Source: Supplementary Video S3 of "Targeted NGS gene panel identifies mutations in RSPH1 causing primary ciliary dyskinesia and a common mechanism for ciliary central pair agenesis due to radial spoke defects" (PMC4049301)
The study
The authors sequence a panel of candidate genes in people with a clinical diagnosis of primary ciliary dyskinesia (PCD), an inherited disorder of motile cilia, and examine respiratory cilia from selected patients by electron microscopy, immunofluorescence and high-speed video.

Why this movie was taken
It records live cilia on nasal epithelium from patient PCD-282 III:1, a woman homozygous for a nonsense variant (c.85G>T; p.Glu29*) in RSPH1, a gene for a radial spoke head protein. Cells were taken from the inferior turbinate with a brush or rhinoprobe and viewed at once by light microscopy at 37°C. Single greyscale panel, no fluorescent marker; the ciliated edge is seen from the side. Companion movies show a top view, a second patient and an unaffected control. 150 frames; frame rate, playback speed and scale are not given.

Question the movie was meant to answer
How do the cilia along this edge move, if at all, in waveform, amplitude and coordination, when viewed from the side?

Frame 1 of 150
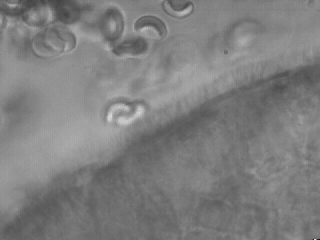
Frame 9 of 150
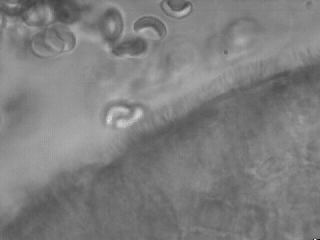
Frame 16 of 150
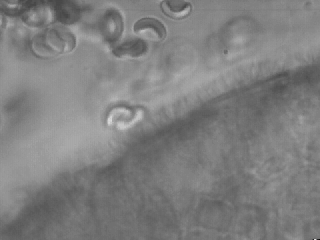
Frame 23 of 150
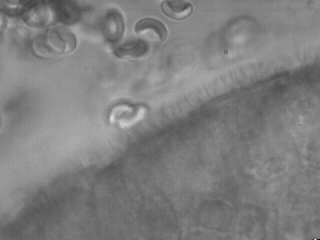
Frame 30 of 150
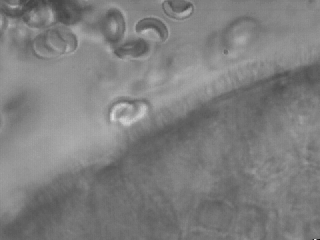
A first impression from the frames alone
The curled red cell slowly reorients and lifts outward over several beats, beneath its repeating loops. Seen: at matched phases about 46 frames apart the cell does not return to the same state. It begins as a low, two-lobed curl, is a rounder ring with a raised lobe on the side toward the far upper end by frames 85-94, and ends as a tilted oval with a diagonal slit (141-150). Its lower border also lies farther from the cell surface at frame 138 than at frames 1 and 48, by very roughly a sixth of a cilium's length, while its limits along the epithelium barely shift. Inference: the cilia may leave a small net torque or lift each beat although their push along the surface nearly cancels. A translation-only reading would miss this. Slow elastic recovery, rolling out of plane, or two stuck cells shifting against each other could give the same change.

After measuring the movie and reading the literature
Blood cell slowly tilts while rocked by cilia
In one clip, 1 of 7 blood-cell-like bodies followed, the one resting on a patient's ciliary tips, slowly tilted and crept outward a little over three rocking cycles, and the clip cannot show that the cilia caused it.

The causal claim fails for want of tests: there is no cell over still cilia, no second cell at the tips, no depth and only 3.2 cycles. One test that could be run went against it. Another body that loops just as strongly shows no slow trend.

What is seen is this. A body resembling a curled red blood cell sits at the tips of cilia that should lack the radial spoke head protein RSPH1. It is rocked round a loop about every 47 frames. On top of that it creeps outward by 1.8 +/- 0.7 pixels and tilts by 6.4 +/- 2.3 degrees per 100 frames. Both trends survive changes of period and trimming of either end. Each cycle lies outside the one before at 47 of 47 and then 40 of 47 phases. Of seven bodies tracked, only this one does so. Tissue and a fixed dust speck stay still, and known motion was recovered in a synthetic test apart from a reference-point offset.

The reader's wording needs narrowing. The lower border is at nearly the same height at frames 1, 48 and 94 and clears only in the last cycle, by about a tenth of a cilium (cilium length by eye). Troughs did not rise in the last cycle. The tilt first goes backward at the chosen phase. Much of the ring and slit appearance recurs within a beat, and the shape nearly returns at troughs. The sideways drift overlaps that of other cells. Tilting about one end could by itself produce the outward creep, so a separate lift is not shown.

The likeliest cause, inferred, is uneven rocking of one loosely held, asymmetric, deformable body. Elastic recovery is a serious rival: published recovery times match the probable clip length, if 47 frames is one beat at the paper's 11.4 Hz. Two sliding cells remain possible.

None of the four other movies has a comparable cell. In the passages found, the source paper describes stiff, uncoordinated and sometimes circular beating, without red cells or transport. Its supplement lists only titles, and the figures opened show no motion. The nearest work tracks beads over nasal cilia; red-cell reorientation in shear is known. What remains new is one anecdote: a real, small, slow change of ordinary kind, whose cause is untested.

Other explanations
1. Elastic recovery after the cell was pushed into the cilia, about 0.22. FOR: published red-cell time constants 0.1-0.3 s (quoted in PMC8303182) match a clip of about 0.28 s, if 47 frames is one beat at 11.4 Hz (inferred). AGAINST: shape nearly returns at troughs.
2. Two stuck cells sliding, about 0.15. FOR: two arcs moving differently; spacing 23 to 19 px by frame 150; a touching pair elsewhere in the field. AGAINST: single neighbours are also bowl-shaped; spacing has no steady trend (0.09 px/100 frames); arc fits noisy (residual up to 1.8 px, 6 deg).
3. A fixed lift or torque per beat, about 0.05. FOR: crests rise 0.8 and 1.0 px. AGAINST: troughs rise 1.2 then 0; tilt reverses at the chosen phase; no trend in the other looping body.
4. Slow wander that only looks like a trend in 3.2 cycles, about 0.05. FOR: about 2.7 SE. AGAINST: cycle differences keep sign (47/47, 40/47 outward).
5. Stage drift, common flow or focus alone, about 0.03. AGAINST: tissue and dust fixed; none of the other 6 tilts comparably.

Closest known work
Nearest: PMC5510807 (passages opened): 4.5 um beads over nasal cilia by high-speed video with a tip-ellipse flow model. Same: passive bodies beside a side-on ciliated edge. Differs: straight paths of spheres, speed against height; no tilt or lift in the passages read. Left as new: one anecdotal tilt of a non-spherical body over RSPH1-deficient cilia.
PMC4518617 (abstract opened): bead speeds 1-150 um/s, controls only. Same: passive tracers near nasal cilia. Differs: no tilt, no patient beads.
PMC8767062 (passages opened): red cells in steady shear flip-flop and change orbital angle with shear rate. Same: reorientation by flow. Differs: no cilia.
PMC8303182 (passages opened): red-cell deformation and recovery. Same: possible slow reshaping. Differs: pillar array.
PMC6197291 (not opened, listing): bead attached to a single ciliary tip.

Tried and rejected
My earlier draft said the cells farther out move inward, opposite to the object; their inward slopes are each within about 1 SE of zero, so that contrast is withdrawn, as is the omission of the sixth body. Low-threshold area and orientation merged background and jumped at frame 131. The first rigid fit stuck in early frames (frames 9 and 17) and was replaced by a multi-start fit. Threshold long-axis angle (+7 to +10 deg/100 frames) depends on brightness. Edge-band periods were mixed, 40-71 frames, so beat phase along the edge was not mapped. Rotation of the round dust speck is meaningless.

